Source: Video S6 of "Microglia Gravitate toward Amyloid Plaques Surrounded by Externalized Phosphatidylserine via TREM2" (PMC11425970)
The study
The authors co-culture human iPSC-derived neurons and microglia, and also use brain assembloids and Alzheimer's model mice, to ask how externalized phosphatidylserine and the microglial receptor TREM2 bear on the handling of amyloid-beta (Aβ).

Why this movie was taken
It shows iPSC-derived microglia with frameshift mutations in TREM2 exon 2 on both alleles (TREM2 E2del/ins, loss of function); isogenic control microglia are in a separate movie. Neurons were given 2 µM pHrodo-tagged oligomeric Aβ overnight, then labelled microglia were plated on top with PSVue in the medium. Spinning-disk confocal stacks were recorded for up to 2 h and rendered in 3D in IMARIS. Pink/purple: microglia (CellTracker Deep Red). Red: pHrodo-Aβ (pHrodo is brighter in acidic surroundings). Blue: PSVue, marking phosphatidylserine; it may not be shown in every view. Single rendered view after a title card; clock at lower right (h:min:s), scale bar 8 µm in the last frame. Frame interval not stated.

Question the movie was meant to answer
How do TREM2-mutant microglia move and behave around the labelled Aβ, and what happens to the Aβ over time?

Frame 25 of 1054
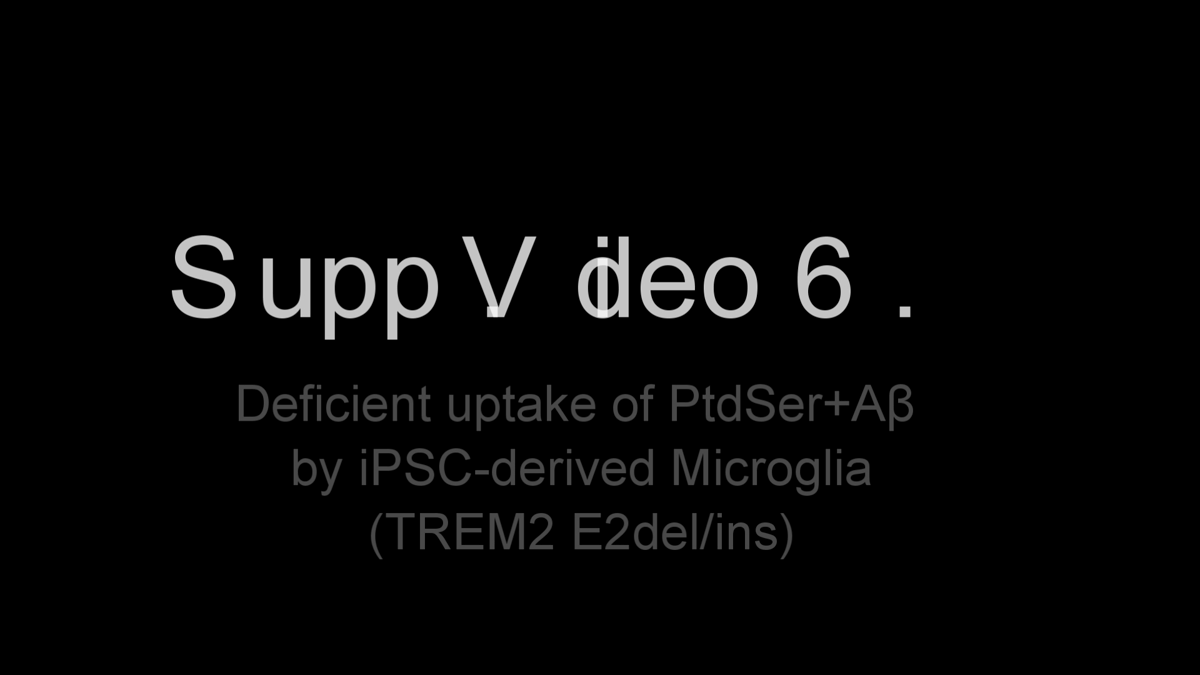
Microglia, the brain's resident phagocytes, crawl among neurons and clear debris, and here human iPSC-derived microglia lacking functional TREM2 meet neurons that were loaded overnight with oligomeric Aβ. Healthy cells keep phosphatidylserine on the inner leaflet of the plasma membrane; a stressed neuron can expose it outside, where phagocytes read it as an "eat-me" signal. In other work, TREM2 binds anionic lipids, including phosphatidylserine, as well as Aβ oligomers, and signals through DAP12 and SYK to drive actin remodelling, engulfment and survival. Captured cargo then passes into phagosomes that acidify and fuse with lysosomes. Frameshifts on both alleles should remove this receptor but leave other phagocytic receptors, such as MERTK and AXL, and the motility machinery in place, so the experiment can ask whether mutant cells fail to reach, grip, engulf or digest the Aβ. pHrodo brightens with acidity, but the neurons may already hold Aβ in their own acidic endosomes, so signal alone will not prove microglial uptake; Aβ must be seen moving into a microglial body.

No cells are visible yet: the title card only gives the authors' conclusion, deficient uptake of phosphatidylserine-positive Aβ, which the coming frames must support.

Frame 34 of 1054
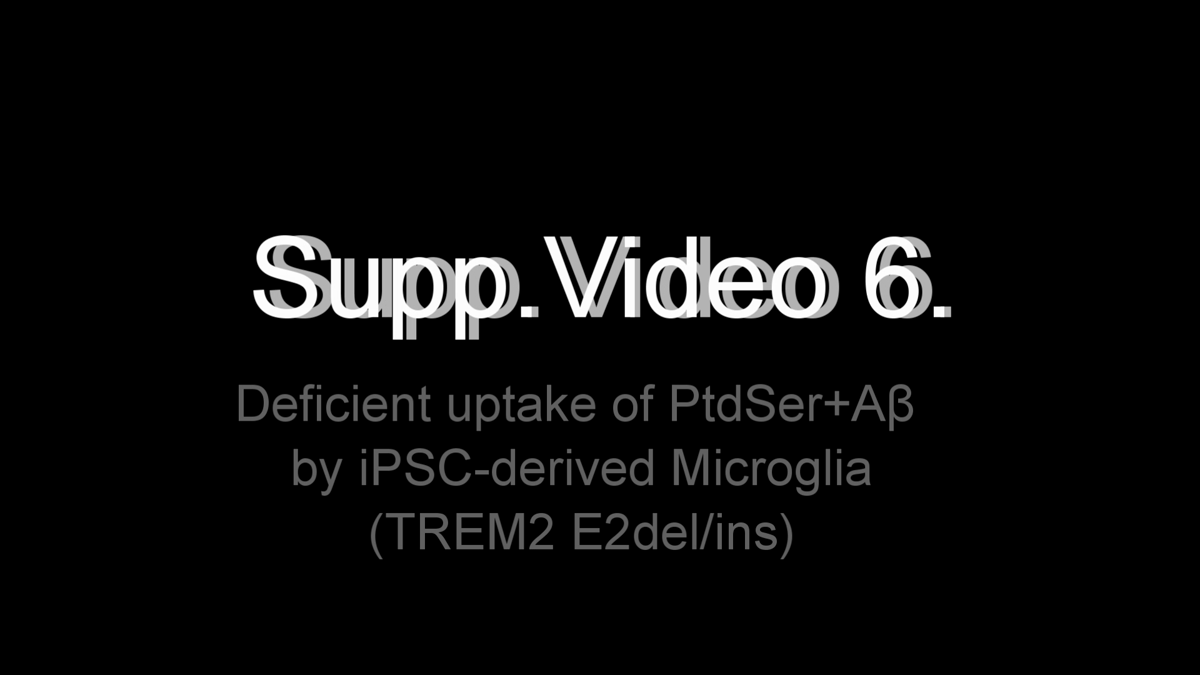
The microglia and neurons are still out of view behind the title card, so this interval gives no evidence yet about how the TREM2-mutant cells move or what they do with Aβ.

The authors' term "PtdSer+Aβ" implies Aβ-bearing neuronal material that also exposes phosphatidylserine. PSVue, a zinc-based probe for anionic phospholipids, should report that exposure because it does not readily cross an intact plasma membrane, although a ruptured cell would also let it reach the inner leaflet. Once cells appear, the way the Aβ behaves can separate the possible defects. A microglial cell that touches Aβ and leaves it in place would probably have a recognition or engulfment fault, whereas one that takes Aβ inside but keeps it bright would point instead to slow digestion.

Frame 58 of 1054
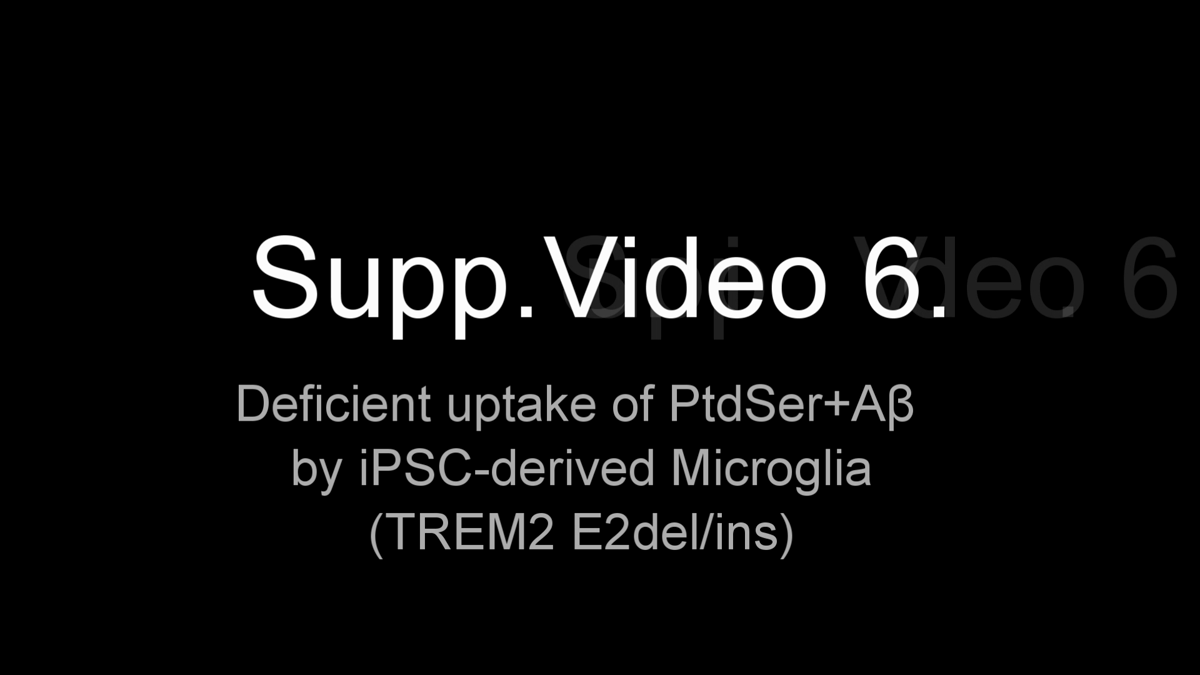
The microglia and neurons remain hidden behind the title card, so this interval shows nothing new about the mutant cells' movement or their handling of Aβ.

The lesion itself helps set expectations. TREM2 exon 2 encodes most of the extracellular immunoglobulin-like domain that binds lipids and Aβ, so frameshifts there should probably leave little or no receptor at the surface, rather than a receptor that binds but cannot signal. Timing matters too: in other work, macrophages and microglia can engulf a particle within minutes, while degradation usually takes hours. A recording of up to 2 h should therefore be long enough to catch uptake, but a lack of Aβ loss would say less about digestion. Because the microglia were added on top, a cell must also be seen touching Aβ before non-uptake can count as a defect.

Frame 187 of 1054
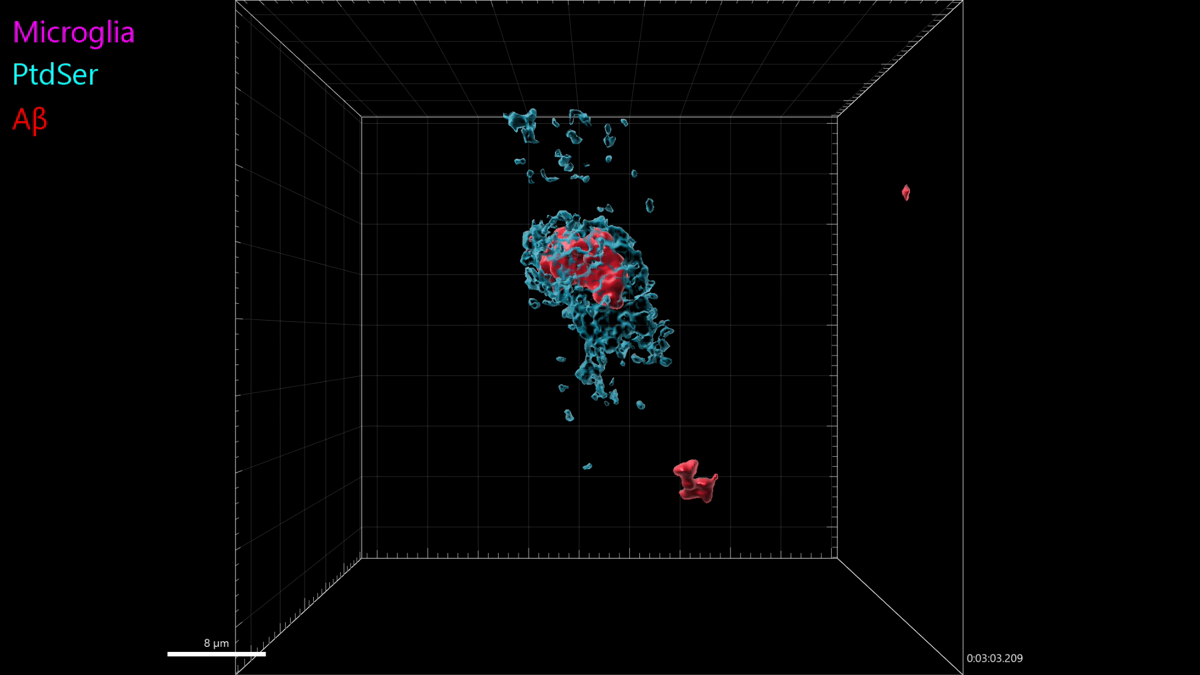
A neuron that took up Aβ now appears to be advertising itself for removal. At about 3 min on the clock, PSVue forms a patchy shell roughly 12–15 µm long around a large pHrodo-Aβ mass, with a tapering extension on one side. That size and shape suit a neuronal cell body with the base of a neurite, though neurons carry no label here. The Aβ is bright, so it probably sits in acidic endolysosomes. Overloaded lysosomes could stress the cell, raise calcium and activate scramblases that move phosphatidylserine outward. A leaky, dying membrane that admits PSVue would look similar.

Exposure is not universal: a smaller Aβ cluster nearby and a distant speck have no PSVue around them, so they offer a built-in comparison. No microglial surface is visible, so either none has arrived or that channel is not displayed. The target exists before any visible contact, and nothing yet tests the mutant cells.

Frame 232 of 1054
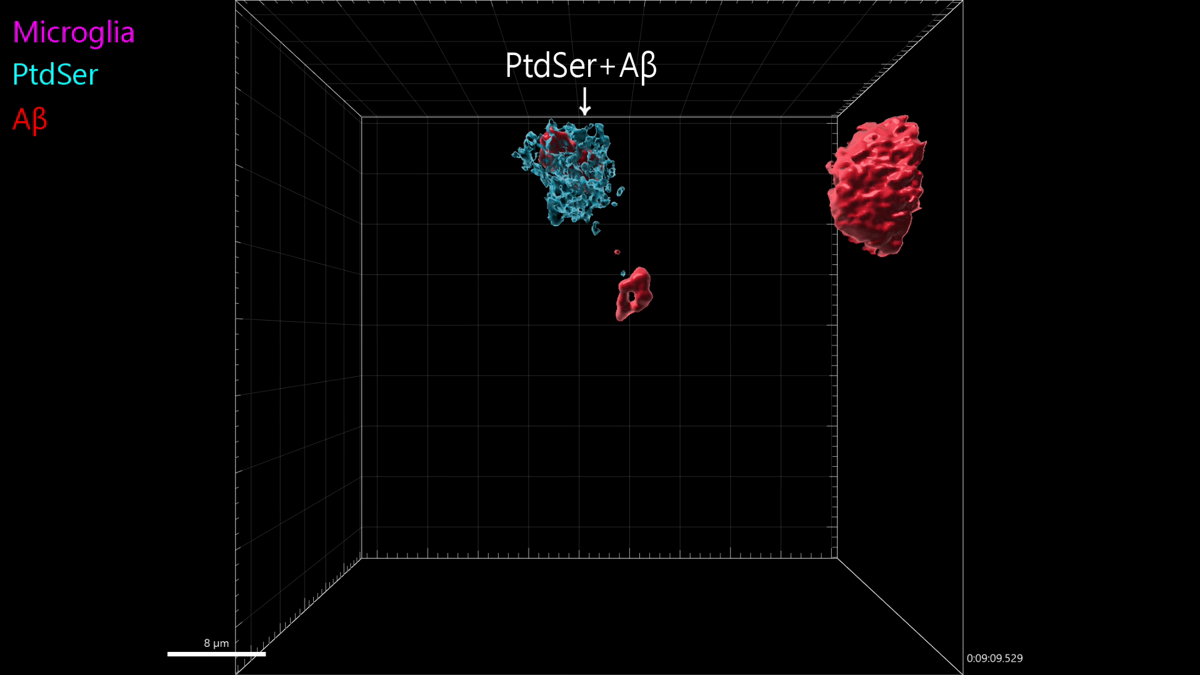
A TREM2-mutant microglial cell has now come into view, but it has not reached the phosphatidylserine-bearing Aβ. At about 6 min it is rounded, roughly 13 µm across, with one small protrusion and more than 20 µm of apparent space between it and the target; by 9 min it is out of view. It may have crawled away or been carried off, and without contact this is not yet failed uptake.

The PSVue-coated Aβ and the smaller Aβ cluster both shift about 10–16 µm in roughly the same direction, which suggests drift or loosely attached material. The coat is sparse at 6 min and dense, but more compact, at 9 min; real loss and re-exposure of phosphatidylserine is a weak explanation, because surface rendering could do the same. My earlier neuronal soma with a neurite looks less secure: a detached dying body or fragment now fits better.

A large Aβ mass without PSVue also appears, too suddenly for accumulation, so it probably moved into view.

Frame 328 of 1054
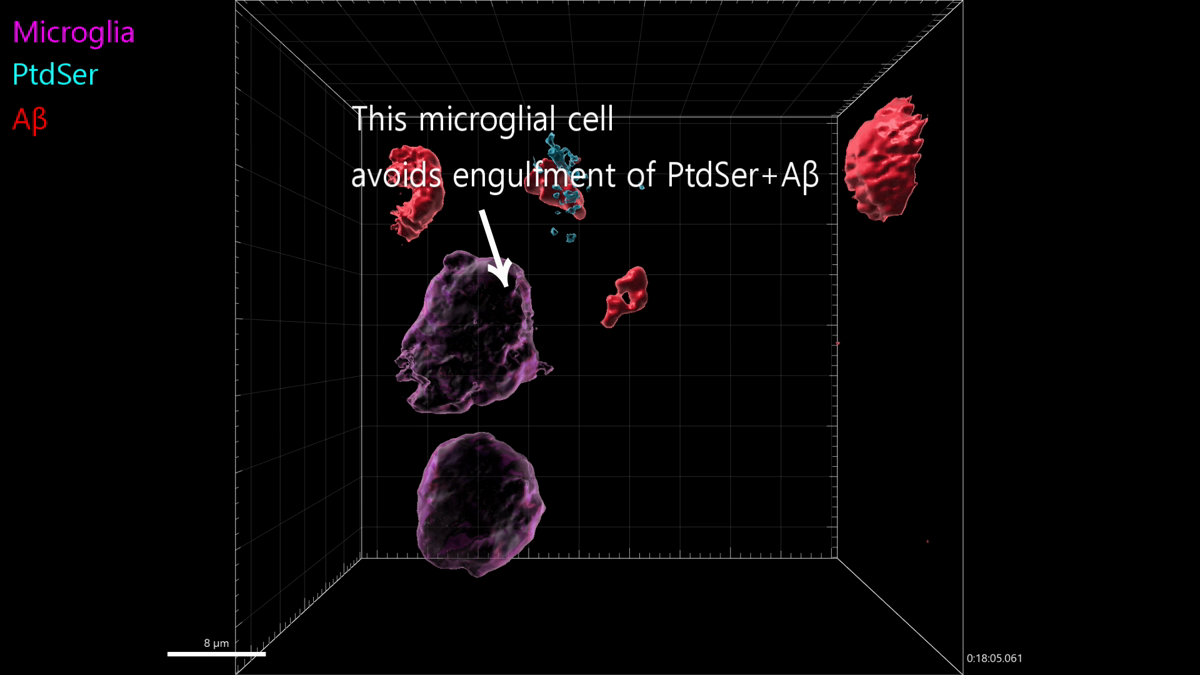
TREM2-mutant microglia are clearly motile, so the loss of TREM2 has not disabled their actin machinery, in line with other work in which unstimulated TREM2-knockout iPSC-microglia moved much like wild type (PMC8906810). By 12 min one has sent a bulb-tipped process about 16 µm long past the phosphatidylserine-bearing Aβ, ending about 3 µm from the smaller Aβ cluster. By 15 min the process is gone and a rounded body sits farther from the target, against a second microglial cell; if it is the same cell, it moved nearly 20 µm in 3 min. By 18 min the upper cell has shifted back to within roughly 4 µm, its edge ruffled. The authors call this avoidance, but I see no contact and no Aβ inside either cell, so weak recognition and a simple near miss both fit.

The PSVue coat falls about eightfold between 9 and 15 min and stays sparse at 18 min while its Aβ core persists. With no microglial surface closer than about 4 µm, shedding or probe fading seems likelier than microglial removal. Another Aβ mass appears by 15 min where the process-bearing cell had been and more than triples in apparent size by 18 min; nothing was visible there at 9 min, so the cell may have left it behind or it may have moved into view.

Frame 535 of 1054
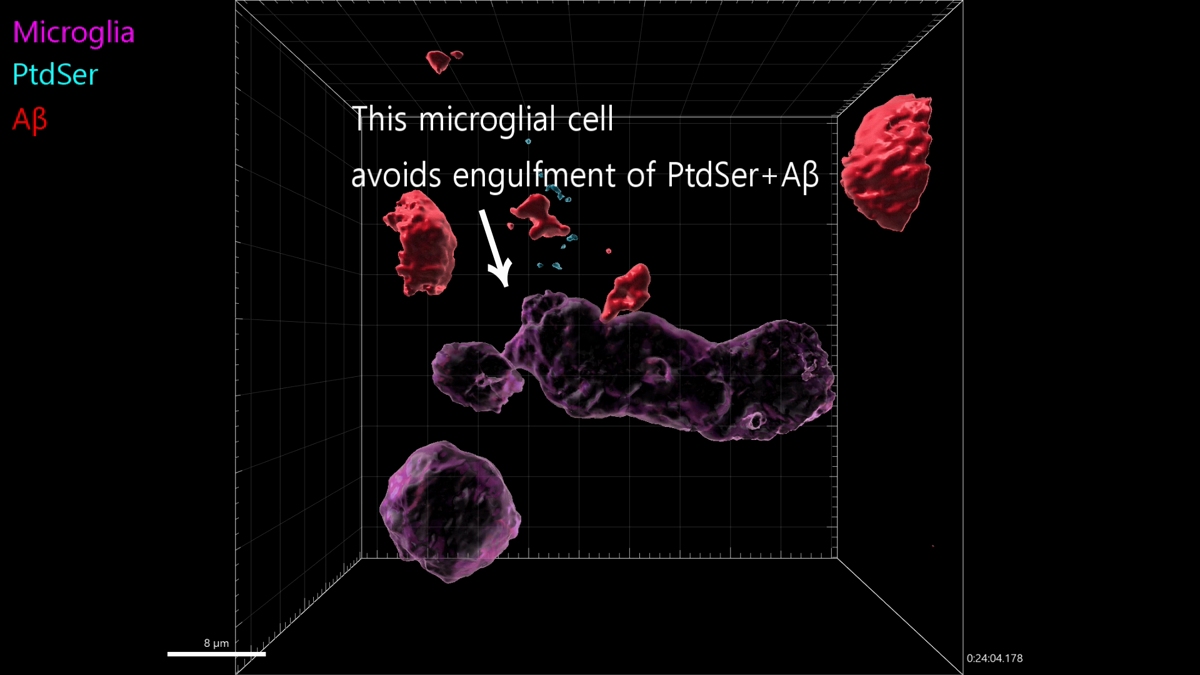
The pointed-out TREM2-mutant microglial cell now reaches its target but does not keep it. Between 18 and 21 min it changes from a compact body to a many-lobed one, and a thick arm extends across the phosphatidylserine-bearing Aβ. By 24 min the arm is gone and the Aβ core remains outside, slightly reshaped. This is the first probable contact, although overlap in depth could mimic it. In other work, receptor binding drives a closing phagocytic cup through SYK and actin. Here extension works but capture does not follow, which fits weak recognition or failed cup closure. Remaining PSVue is sparse, however, so a faded eat-me signal could also explain it.

The microglial material then stretches to about 33 µm, with a bulb trailing on a thin neck, suggesting migration with a slow-retracting rear; a second constriction means two cells may be joined. It now abuts the smaller, PSVue-negative Aβ cluster, also without visible uptake. The lower cell stays round and nearly still, so motility varies between mutant cells.

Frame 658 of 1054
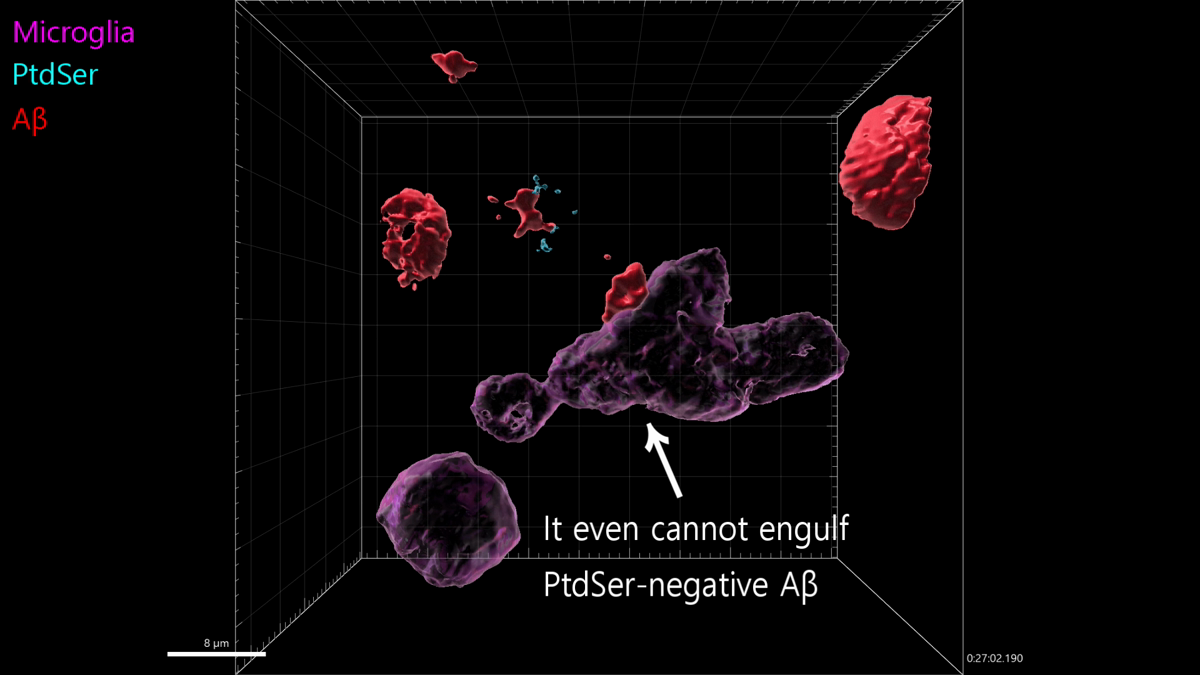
The TREM2-mutant microglial cell is now pressed against the smaller, PSVue-negative Aβ and still does not take it in. Between 24 and 27 min it pushes out a blunt lobe about 6 µm long beside the cluster, leaving the Aβ in a notch between lobe and body. This could be the start of a phagocytic cup, but an ordinary migratory protrusion would look the same. The Aβ keeps its size and place, so neither engulfment nor digestion is evident. The trailing bulb moves 3–4 µm toward the body, consistent with rear retraction, while the near edge of the cell withdraws from the PSVue-flecked Aβ.

TREM2 also binds Aβ itself in other work, so its loss could impair capture without phosphatidylserine. But pHrodo brightness outside microglia suggests this Aβ sits in acidic neuronal compartments; an intact neuron showing no eat-me signal would normally be spared. Only the isogenic control can separate these, and three minutes of contact is brief.

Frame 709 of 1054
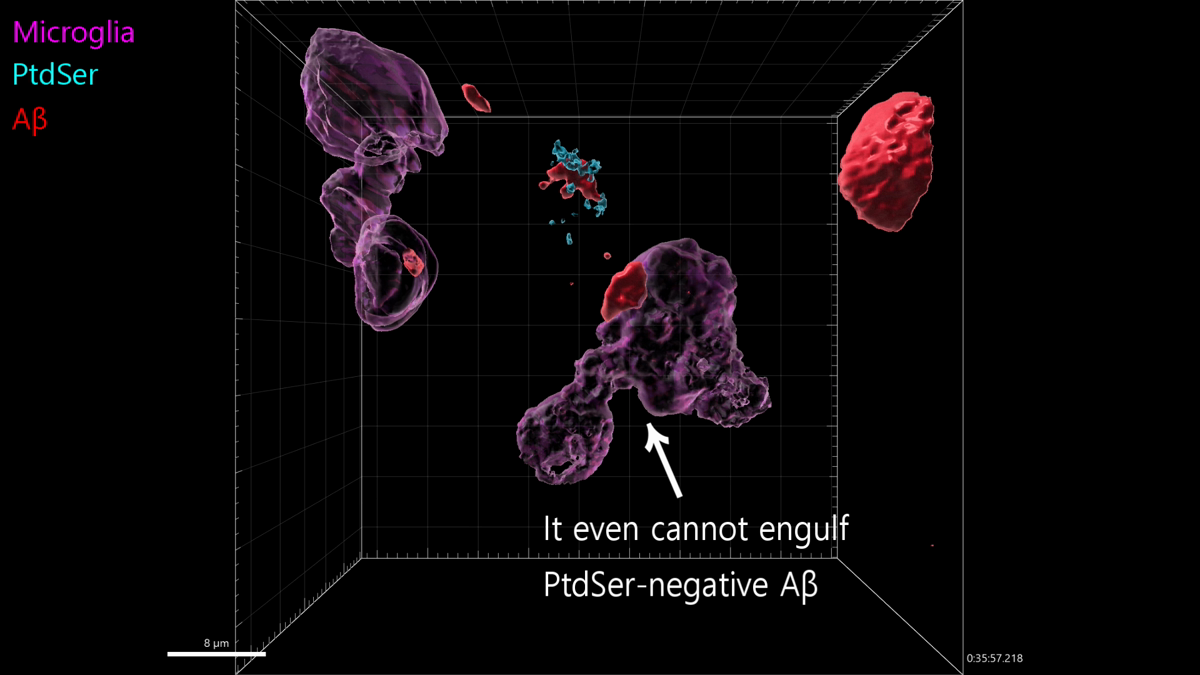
The TREM2-mutant microglial cell stays against the PSVue-negative Aβ for another nine minutes without engulfing it. The Aβ keeps roughly its size and place while the cell remodels around it: the lobe on the far side retracts by about 6 µm, mostly by 30 min, and the trailing bulb enlarges as its neck thickens. Actin-driven shape change and contact therefore persist, but no cup closes, which strengthens the case for failed engulfment, although an intact neuron might also be spared. The round, nearly still microglial cell is out of view by 30 min, so it has detached or left the imaged volume.

A separate Aβ mass dwindles to fragments by 33 min with no microglial cell visible beside it, so departure from the imaged volume is likelier than digestion. By 36 min other mutant microglia occupy that area, one with a roughly 2 µm Aβ speck inside a hollow, cup-like lobe. No Aβ lay at that spot 3 min earlier, so the cell may have carried it in as limited uptake, though overlap in depth remains possible; TREM2 loss need not abolish other phagocytic routes.

PSVue rebounds around the uncaptured Aβ, so my earlier explanation of simple shedding or probe fading looks wrong; renewed exposure or changing detection fits better.

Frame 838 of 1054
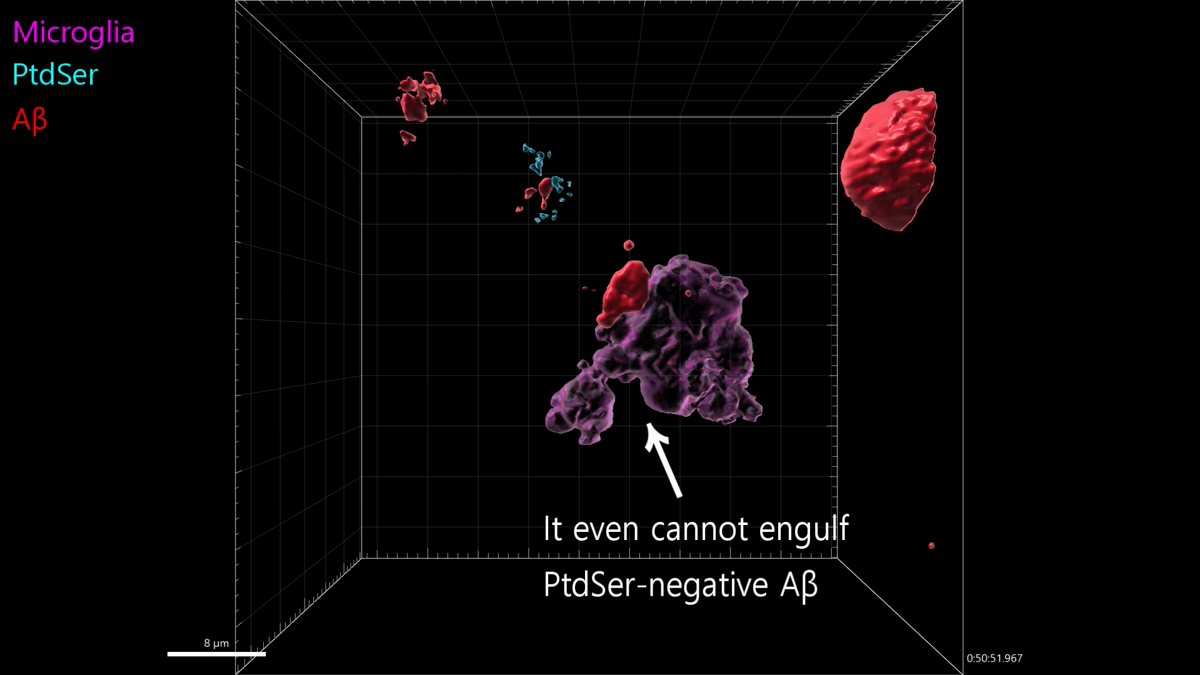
The TREM2-mutant microglial cell has now stayed beside the PSVue-negative Aβ for about 27 minutes without enclosing it, ample time if engulfment can take minutes, as in other work. The Aβ is not being cleared: its pHrodo-bright area grows by about 30% between 36 and 51 min while it stays outside the cell. Continued delivery to, or acidification of, neuronal endolysosomes would do this; in other work neurons take up Aβ42 oligomers and accumulate them there (PMC7658065). More of it moving into view is possible. Membrane remodelling continues: a knobbed process about 5 µm long reaches away from the cell at 42 min and is gone by 45, when a round bleb-like bulge briefly appears. The trailing bulb shrinks, probably by retraction, though dye fading or cell stress could contribute. A tiny Aβ speck overlaps the body from 42 min but holds one spot while the cell changes shape, which favours overlap in depth over cargo carried by the microglia.

The PSVue-flecked Aβ breaks into smaller pieces with no microglial cell touching it, so its loss need not mean clearance. Disintegrating debris or leaking acidic compartments could dim pHrodo; bleaching alone is unlikely because neighbouring Aβ expands.

The speck-bearing microglial lobe is out of view by 39 min together with its Aβ, as expected if it carried the Aβ, but both could have left the imaged volume separately. Its neighbours are gone by 45.

